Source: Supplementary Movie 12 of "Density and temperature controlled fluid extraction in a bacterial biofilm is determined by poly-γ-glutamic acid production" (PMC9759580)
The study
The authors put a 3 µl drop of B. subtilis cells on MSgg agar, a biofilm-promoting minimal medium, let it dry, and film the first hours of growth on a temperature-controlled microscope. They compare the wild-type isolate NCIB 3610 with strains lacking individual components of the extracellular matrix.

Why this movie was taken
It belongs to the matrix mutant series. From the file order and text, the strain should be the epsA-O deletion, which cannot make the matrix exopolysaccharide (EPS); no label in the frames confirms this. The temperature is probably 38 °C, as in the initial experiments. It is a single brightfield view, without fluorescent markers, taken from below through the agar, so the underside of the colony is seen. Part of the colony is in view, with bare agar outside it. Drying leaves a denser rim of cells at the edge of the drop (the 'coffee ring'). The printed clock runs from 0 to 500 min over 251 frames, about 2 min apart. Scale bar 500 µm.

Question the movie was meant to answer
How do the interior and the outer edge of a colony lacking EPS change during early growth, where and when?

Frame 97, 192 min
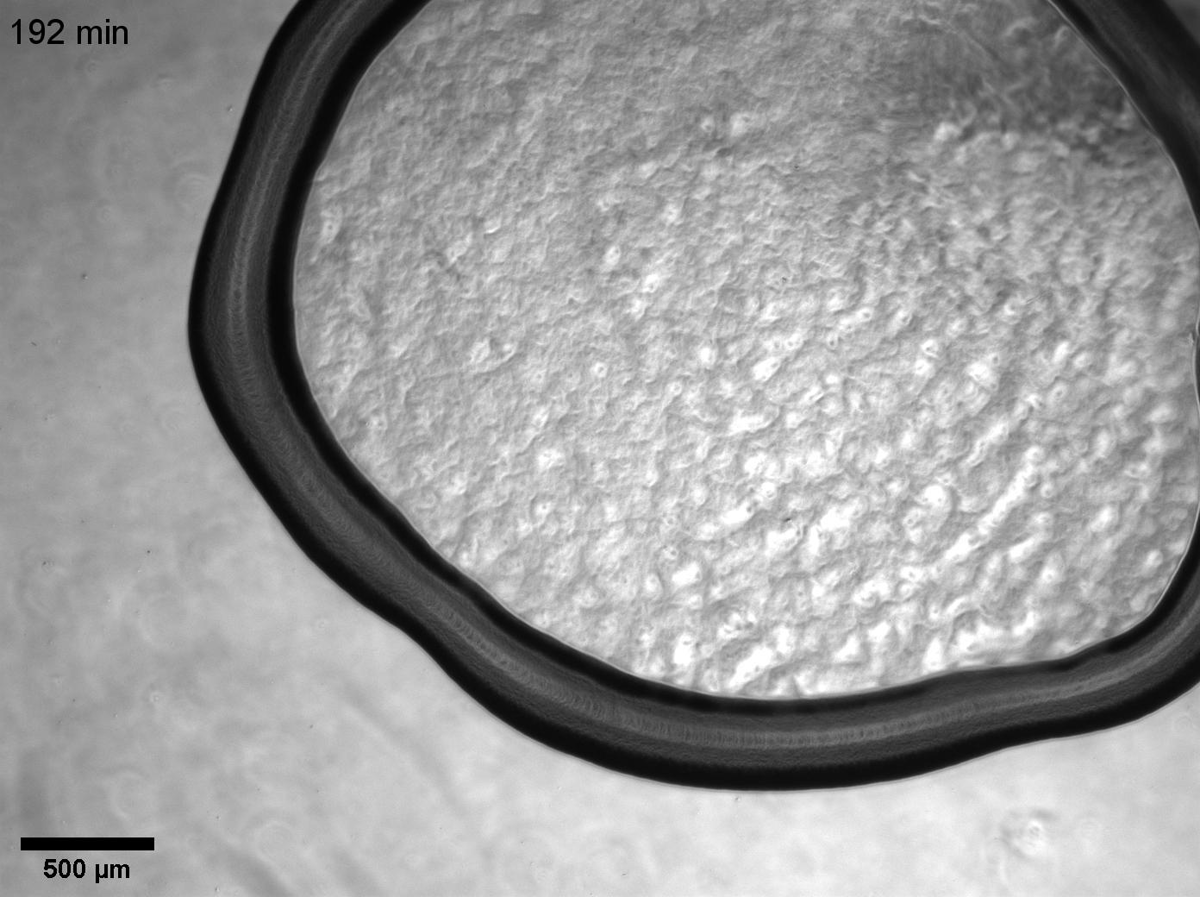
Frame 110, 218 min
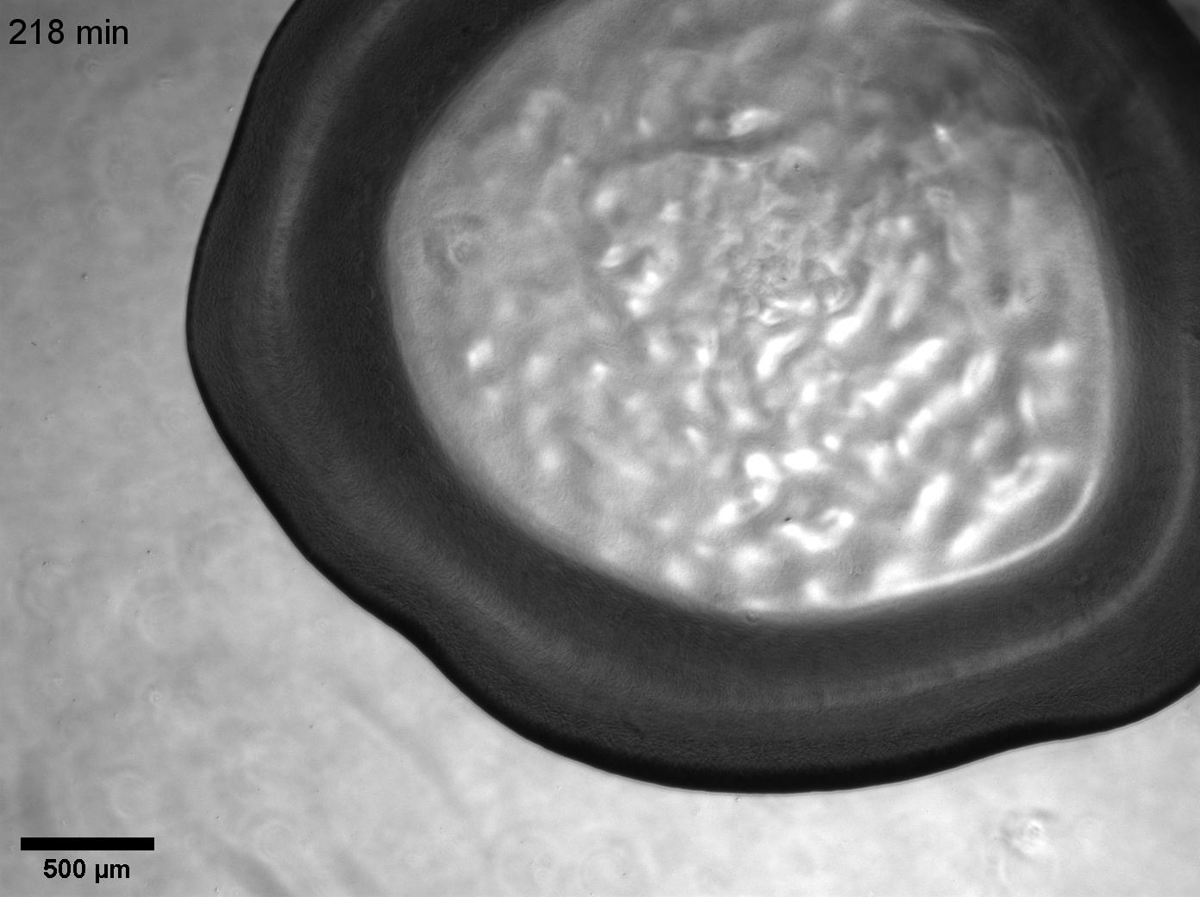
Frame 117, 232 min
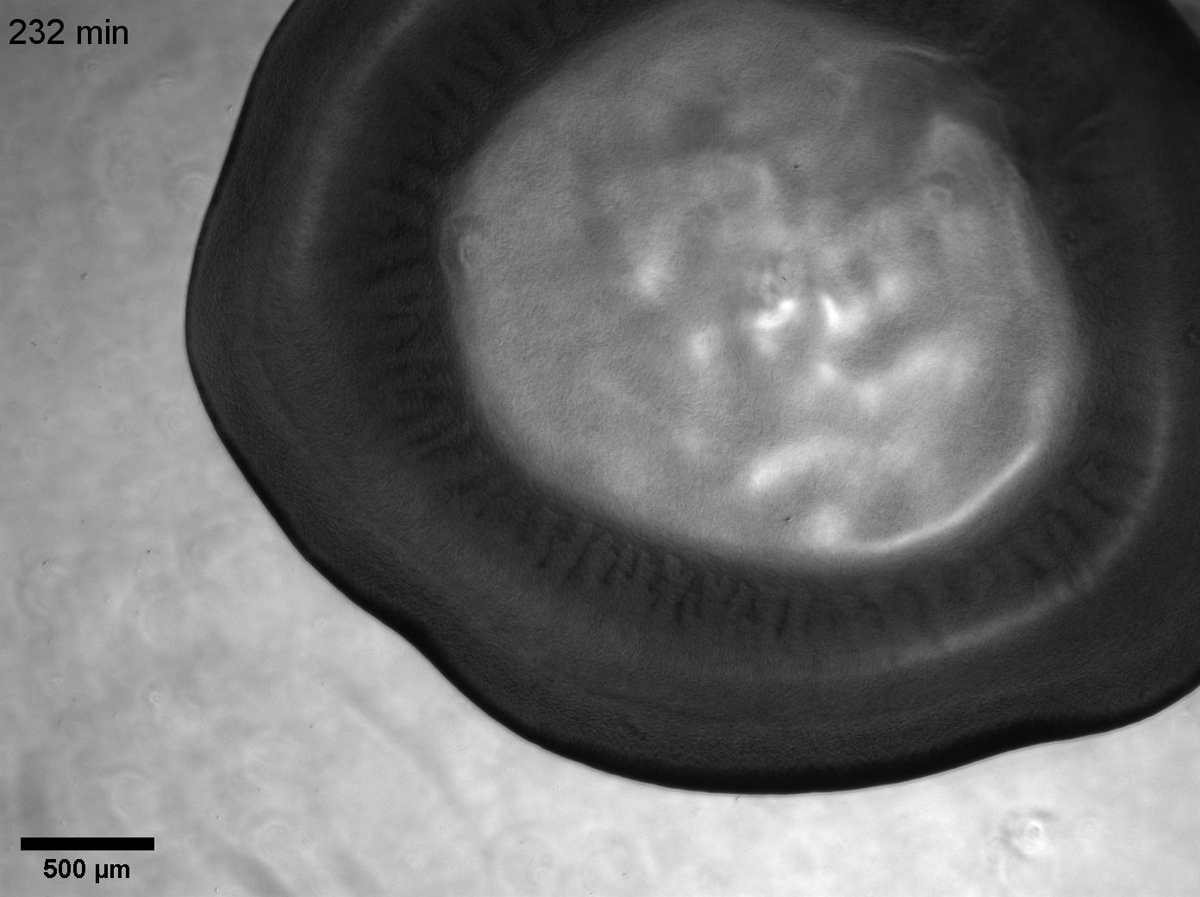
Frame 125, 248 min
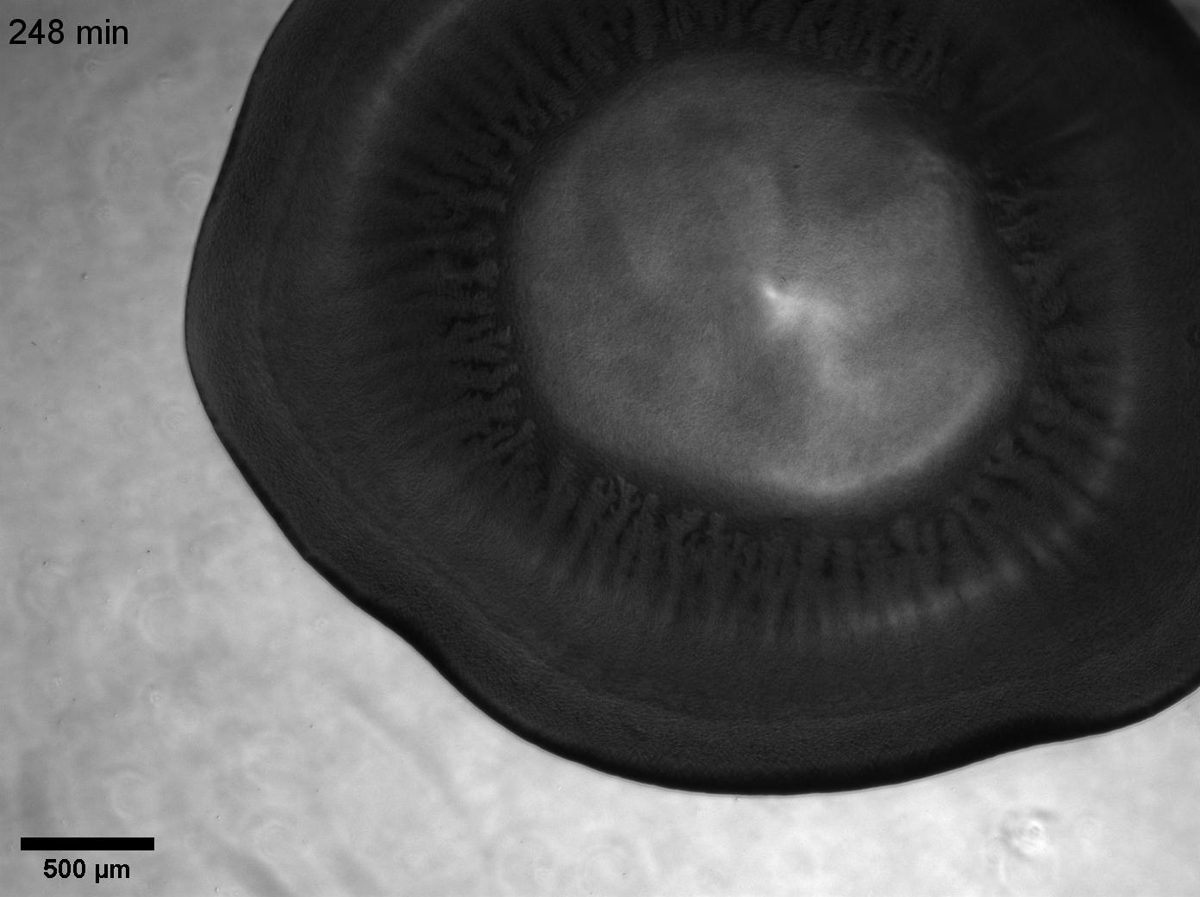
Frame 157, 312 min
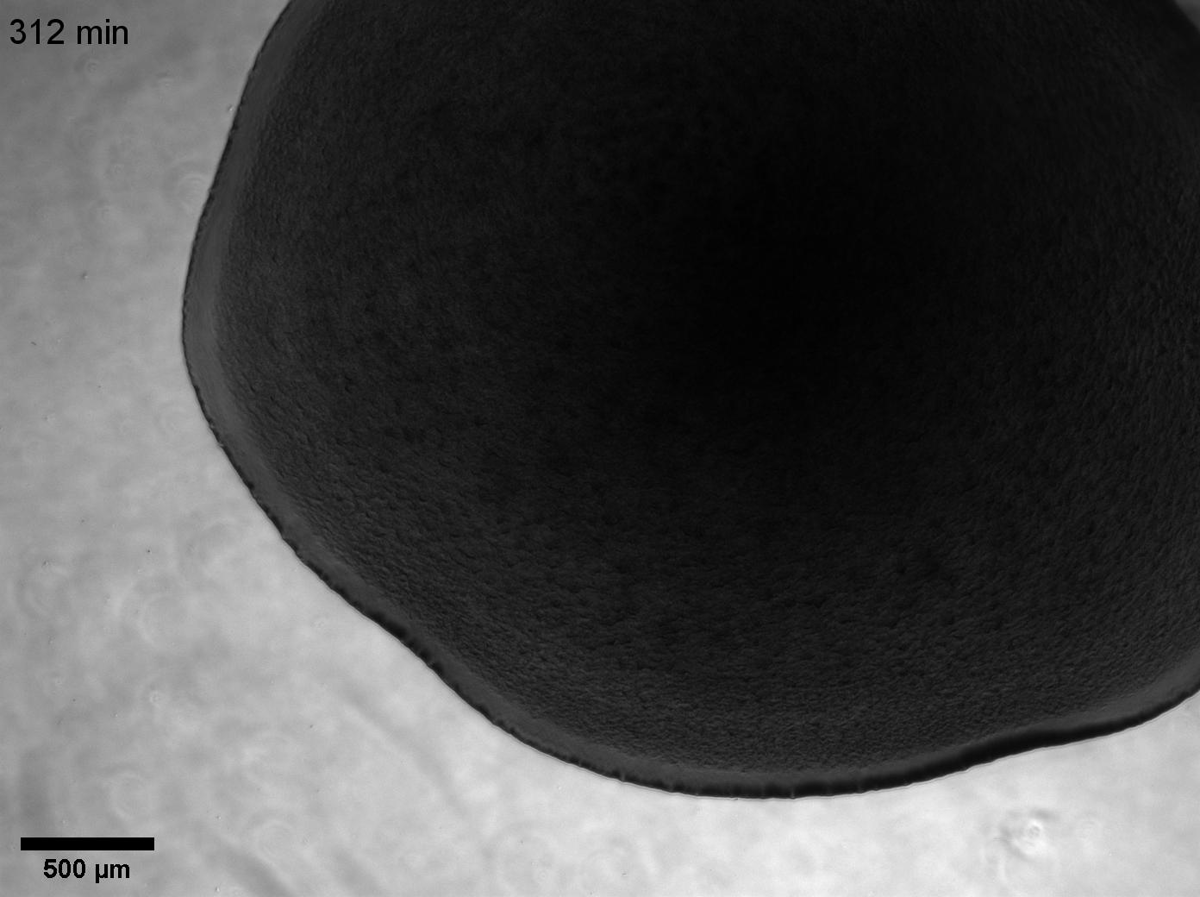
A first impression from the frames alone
Cells sort into regular radial streaks laid down behind the inward front. Seen: dark radial stripes roughly 100 µm apart appear at about 220 min over ground the front has just crossed. They lengthen and branch at their inner ends and bead the old crest. Individual segments stay nearly in place while the front moves on at about 15 µm/min, and the pattern is gone by about 302 min. A fluid mass that keeps a pattern it does not carry along needs an active sorting process. Inference: surfactant-driven fingering, or bioconvection of oxygen-seeking swimmers starting once the liquid passes a critical depth. Nothing in the background predicts such streaks. If the strain lacks EPS, the low viscosity and possible loss of the EpsE clutch could favour either mechanism.

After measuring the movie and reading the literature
Radial fingers behind a closing liquid front, already published
As liquid floods inward across a bacterial colony thought to lack its main matrix sugar, branching radial fingers form just behind the front and stay almost still until they fade; they are visible in both such colonies examined, and the authors already show and name them.

When a Bacillus subtilis colony that probably lacks EPS draws liquid from the agar, a dark wet band closes from the dense rim to the centre. The first reader saw radial streaks behind this front. They are real, and they appear in 2 of 2 independent colonies presumed epsA-O (Movie 12; Movie 18). Movie 16 is the same recording as Movie 12 and does not count.

What causes them could not be tested. No movie opened gives film depth, cell density, or a finger-bearing colony with altered motility, surfactin or oxygen. 'Cell sorting' therefore stays unproven: dark may mean more cells, a thicker layer or a tilted surface.

In Movie 12 the texture turns radial by 228 min, reaches the centre by 294 and is lost by 302-318 min. Dark lines are about 133-173 um apart, with only weak periodicity. The front moves at 14.5 um/min. Streaks 150-300 um behind it move 0-3 um/min, in the lower sector from 238 min and in the left sector throughout (9 of 9 steps). Early on, deeper zones overlapping the crest move faster, 5-9 um/min. The streaks do not copy earlier clumps. Contrary to the reader's picture of a fixed crest, the crest travels inward at about 13 um/min and is beaded by the slower streaks.

The wild-type movie shows no radial fingers, but that is one movie in which the front stops early. It does not prove that missing EPS causes them.

The finding is in the source paper. It reports a 'finger-like instability', unrolls and plots the fingers in Fig. 3a,b, and suggests that cells at the fluid/air interface cause inverse Saffman-Taylor fingering. Figs 2 and 4 and Supplementary Fig. 5 add no fingers. The EpsE idea gains no support there: the authors exclude EpsE for motility arrest. Fingering in a broad sense is the best reading. Bioconvection fits poorly, since published plumes in deep chambers migrate and form lattices. Surfactin is not needed for the flood, but its role in fingers is unreported.

One small point is left. In two sectors of Movie 12, contrast peaks 105-233 um behind the outer front and is low at the front. An inner boundary may be the unstable one. Against this, an earlier, noisier front detector found contrast at the front, the front contour itself roughens, and the test failed technically in Movie 18. Confocal depth imaging with labelled cells would decide.

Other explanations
1. Bioconvection, about 7%. For: motile B. subtilis in fluid, plume diameter ~130 um early on. Against: published plumes need deep chambers (500-1000 um for the scaling series), migrate, merge and reach ~500 um spacing; here radial, nearly fixed, tied to the front. No depth or oxygen test here. 2. Surfactin-driven (Marangoni) fingering, about 10%. srfAA epsA-O keeps the fluidisation plateau (Fig. 4a), so surfactin is not needed for flooding; fingers in that strain are not shown. 3. Surface-relief refraction as the source of contrast, about 30%, compatible with fingering. For: the crest is a moving bright line that streaks bead. Against: lobes are textured and sharply bounded. Not separable in one brightfield view. 4. Wrinkling of a cohesive layer, about 8%: authors note a resemblance; against it, fluid mass presumed EPS-free. 5. Imprint of founding clumps: not supported. 6. Focus, lighting or camera artefact: rejected by steady background and a second colony; Movie 18 has a tile seam, but fingers lie all around it.

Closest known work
PMC9759580 (source, opened): the same phenomenon in the same strain class, with figure and proposed mechanism. Left as new: only drift, lag and spacing numbers, from one colony. PMC12806025 (opened, passages): B. subtilis bioconvection, migrating hexagonal plumes in deep closed chambers, not front-tied fingers. PMC9486643 (opened, passages): NCIB 3610 and matrix-mutant development; no fingering in the passages returned. PMC6299137 (opened, passages): Serratia swarm eroding a passive domain; no radial fingers in the passages returned. PMC4613199 (not opened, abstract seen): film flow over a B. subtilis swarm.

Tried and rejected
Movie 18 lag and drift: front tracker followed the outer edge of the bright annulus (r 1.1-1.6 mm), so its front contrast peaks and its drift (correlations mostly below 0.2 after 162 min) are invalid, neither for nor against. Movie 18 alignment index weak and mixed (wrong scale). Movie 18 unrolled coherence between radii 0.18-0.52 at best, negative at others; spacing about 180-280 um at r 700-900 um (assumed bar 117 px, later measured 118 px), wider than Movie 12. Movie 12: first front detector noisy; contour version crashed; drift part of a check crashed, rerun in a check. Late texture correlation 0.12-0.16 at 458-498 min is inside the null maximum; no memory claimed.

